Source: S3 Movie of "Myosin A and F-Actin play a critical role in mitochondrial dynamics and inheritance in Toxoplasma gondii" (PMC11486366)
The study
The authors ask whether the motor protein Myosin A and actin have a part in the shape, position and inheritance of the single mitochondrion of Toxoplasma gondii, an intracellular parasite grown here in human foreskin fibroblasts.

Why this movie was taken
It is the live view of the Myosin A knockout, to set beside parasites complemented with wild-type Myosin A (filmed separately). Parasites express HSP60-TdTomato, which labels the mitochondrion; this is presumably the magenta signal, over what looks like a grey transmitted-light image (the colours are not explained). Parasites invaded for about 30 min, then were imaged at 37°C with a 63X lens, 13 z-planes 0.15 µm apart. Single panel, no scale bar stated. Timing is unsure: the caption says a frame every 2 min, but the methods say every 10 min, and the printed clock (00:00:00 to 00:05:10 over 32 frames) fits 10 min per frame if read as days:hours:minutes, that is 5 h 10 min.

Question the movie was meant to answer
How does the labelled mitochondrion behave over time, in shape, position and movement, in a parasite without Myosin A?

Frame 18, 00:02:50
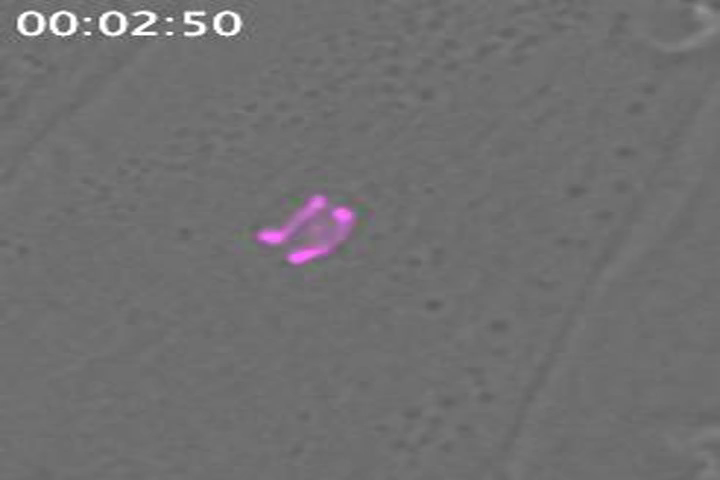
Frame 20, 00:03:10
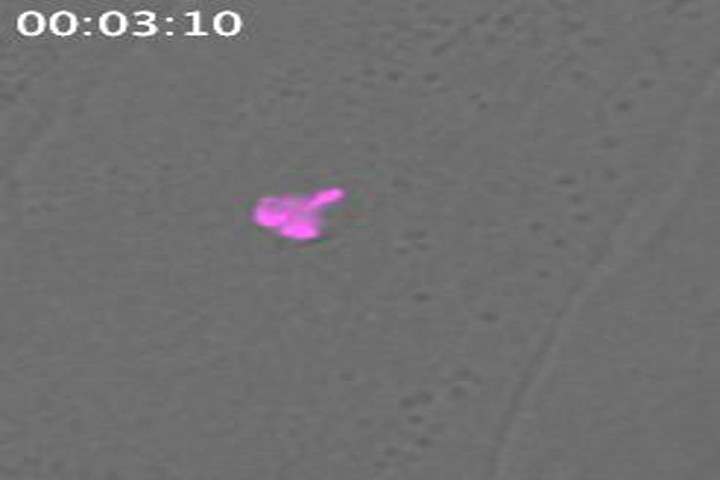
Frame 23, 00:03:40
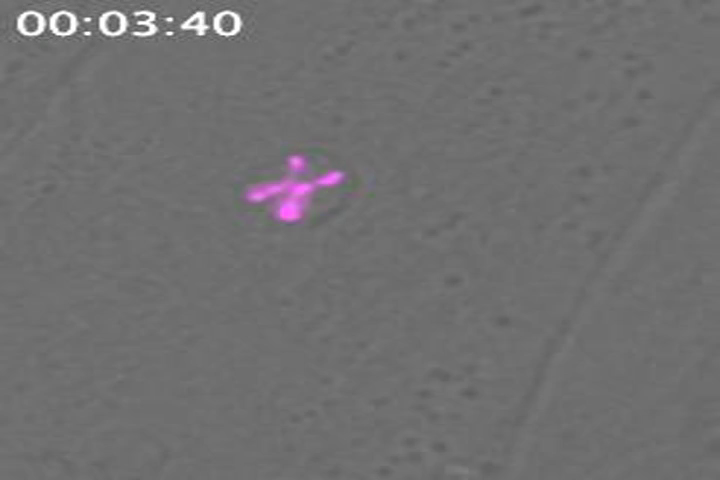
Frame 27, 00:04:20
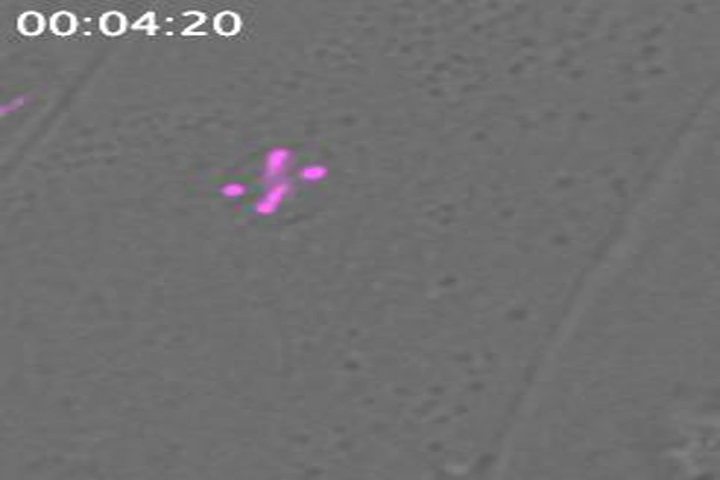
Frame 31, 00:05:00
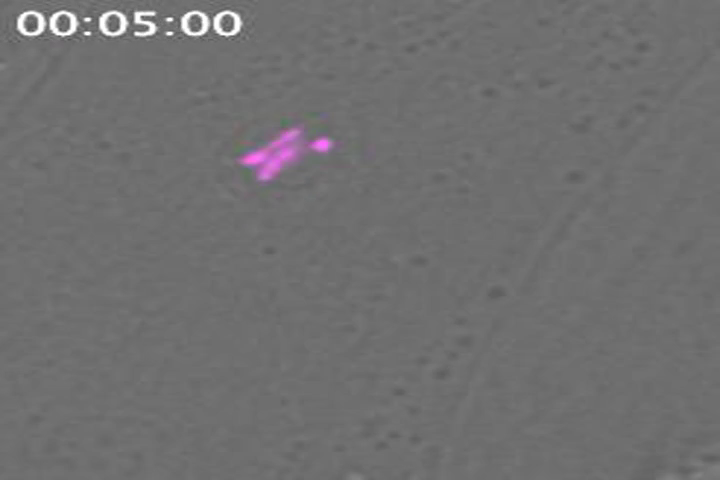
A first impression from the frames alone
Four mitochondrial ends keep their bearings while the pairs of ends that look joined keep changing. Seen: from about frame 17 the HSP60-TdTomato ends point in four nearly constant directions, but the visible links change. In frames 18-19 neighbouring ends are paired as two side limbs. In frames 23-26 two opposite ends share a long strand. In frame 27 the central rods run between the other opposite pair, and the first pair is left as isolated ovals. In frames 29-31 side-by-side strands return, and in frame 32 all four ends meet in a cross. Known: intracellular Toxoplasma mitochondria have patchy contacts with the inner membrane complex. Inference: the ends may be long-lived anchor points at different depths, with slack tubule between them that sags in and out of the shallow stack or crosses at the centre. If so, anchoring would survive without Myosin A and only the spans between anchors would be unstable. Real local fusion and fission would look the same, but is not expected in this parasite.

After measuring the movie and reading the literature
Four steady ends are probably two daughter parasites
In this one movie the four bright ends do keep their directions, but they are probably the two ends of each of two new daughter parasites, and all nine 'complemented' control panels in the paper's Figure 5B resemble frames of it, so it cannot show that anchoring survives without Myosin A.

The first reader saw four mitochondrial ends that keep their directions from frame 17 while the links between them change, and proposed anchors that outlast the loss of Myosin A. The tests this needs, depth, a pellicle marker and cell borders, cannot be run on this projection.

The steady directions are real, in one vacuole. Four ends can be picked in 14 of 16 frames, with a spread of 8-13 degrees. Outlines agree far better than randomly rotated ones at all six settings tried (0.53-0.66 against at most 0.34). Against a special event at frame 17, frames 1-16 are nearly as steady among themselves (0.51-0.59). The changing links are only partly borne out: the crossed pairing is strongest in 11 of 14 frames, the side pairing in two at most. Falling signal and a clipped, compressed overlay mean that a lost link is weak evidence of a gap.

The anchor reading is not supported. The preceding frames look like division: one mass becomes a club at frame 12, a rod with a loop at 14-16, and two limbs at 18. Four ends would then be two for each daughter, and a still pair of cells gives steady bearings without anchors. This is inferred. Cell borders are unresolved, and the dominance of the cross fits side-by-side daughters poorly; they must overlap, or the mitochondria may still be joined.

The strain is also in doubt. All nine 'Complemented' panels in Figure 5B resemble frames of this movie. The comparison was by eye; on four panels, end positions ranked my chosen frame first twice and second twice. The paper describes S2, complemented, as sperm-like to lasso within 20-30 minutes and then dividing, which fits this file; the file called S2 has a 38-minute clock and a large vacuole. An exchange of files S2 and S3 is likely but unproved: panel times mostly disagree with the clock, and I could not match the knockout panels at 270', 310' or 340' to S4.

Stable contacts with tubule moving between them are known for up to 30 minutes in normal parasites (PMC5311943). Only the longer duration would be new, and contact was not measured. The other three movies cannot test four ends.

Verdict: steady ends real, changing links overstated, probably a two-daughter stage already pictured in Figure 5B. Nothing here shows anchoring without Myosin A. The useful by-product is a caution about which strain this file shows.

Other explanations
1. Long-lived anchors on a knockout mitochondrion with slack spans (first reader). FOR: steady bearings; stable pellicle contacts are published for normal parasites. AGAINST: strain doubtful; no pellicle marker; a still pair of cells gives the same bearings. Anchoring shown without Myosin A here: 4%.
2. Unchanging links hidden by depth, fading or clipping. FOR: thin stack, falling signal, links lost and regained. AGAINST: two separate limbs in f18 against a cross in f23-26 suggests some real movement. Likely a large contributor (60%), not exclusive of the best explanation.
3. One undivided, branched mitochondrion, or two daughters' mitochondria still joined. FOR: crossed pairing strongest in 11 of 14 frames; interconnected mitochondria occur, about 11% in fixed knockout and 2% in complemented parasites (Fig 2B). AGAINST: separate limbs in f18; the paper calls this series divided. 22%.
4. Real local fission and fusion. Untested at 10-min steps without depth; nothing requires it. 3%.
5. Figure label wrong and movie label right (real knockout). FOR: the S3 caption; I could not confirm the knockout panels in S4 at 270', 310' or 340', so figure-to-movie labels are not verified throughout. AGAINST: the text's S2 description and 10-min frames fit this file; the S2 file steps 1 min to 38 min. 15%.

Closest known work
Nearest: PMC5311943 (opened, passages): 10-s time-lapse of intracellular parasites with mitochondrion-pellicle contacts lasting whole 10-30 min recordings and brief extensions between. Same: stable sites, moving tubule. Differs: normal parasites, shorter, contact assessed directly. Left as new here: only duration (about 2.5 h) in one vacuole, with contact untested.
PMC11486366 (source, opened): Fig 5B appears to show the same cell as complemented and dividing; bearings not analysed.
PMC9845740 (opened, passages): LMF1-IMC10 tether at patchy contacts and in dividing parasites, fixed cells; nothing on live end positions.
PMC10983951 (preprint, opened, passages): same live-imaging text, some different panel times.
PMC7018656 (abstract only): LMF1 needed for peripheral distribution.

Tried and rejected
My first claim that the fixed pose begins at frame 17: dropped, because frames 1-16 are nearly as steady among themselves (0.51-0.59 against 0.53-0.66). Side-by-side pairing as proof of two daughters: came out against (2 of 14 frames). End picking by fixed direction alone: biased, so backed by outline correlation. Best-path links: run through the centre and do not separate pairings. Four end positions alone as a panel match: first in only 2 of 4. Borders in the green channel: hidden by overlay edges. First S4 crops locked onto wrong objects; recropped by tracking. A check background of zero is not a noise estimate. The figure is not readable as pixels in the sandbox, so a blind image match could not be run.

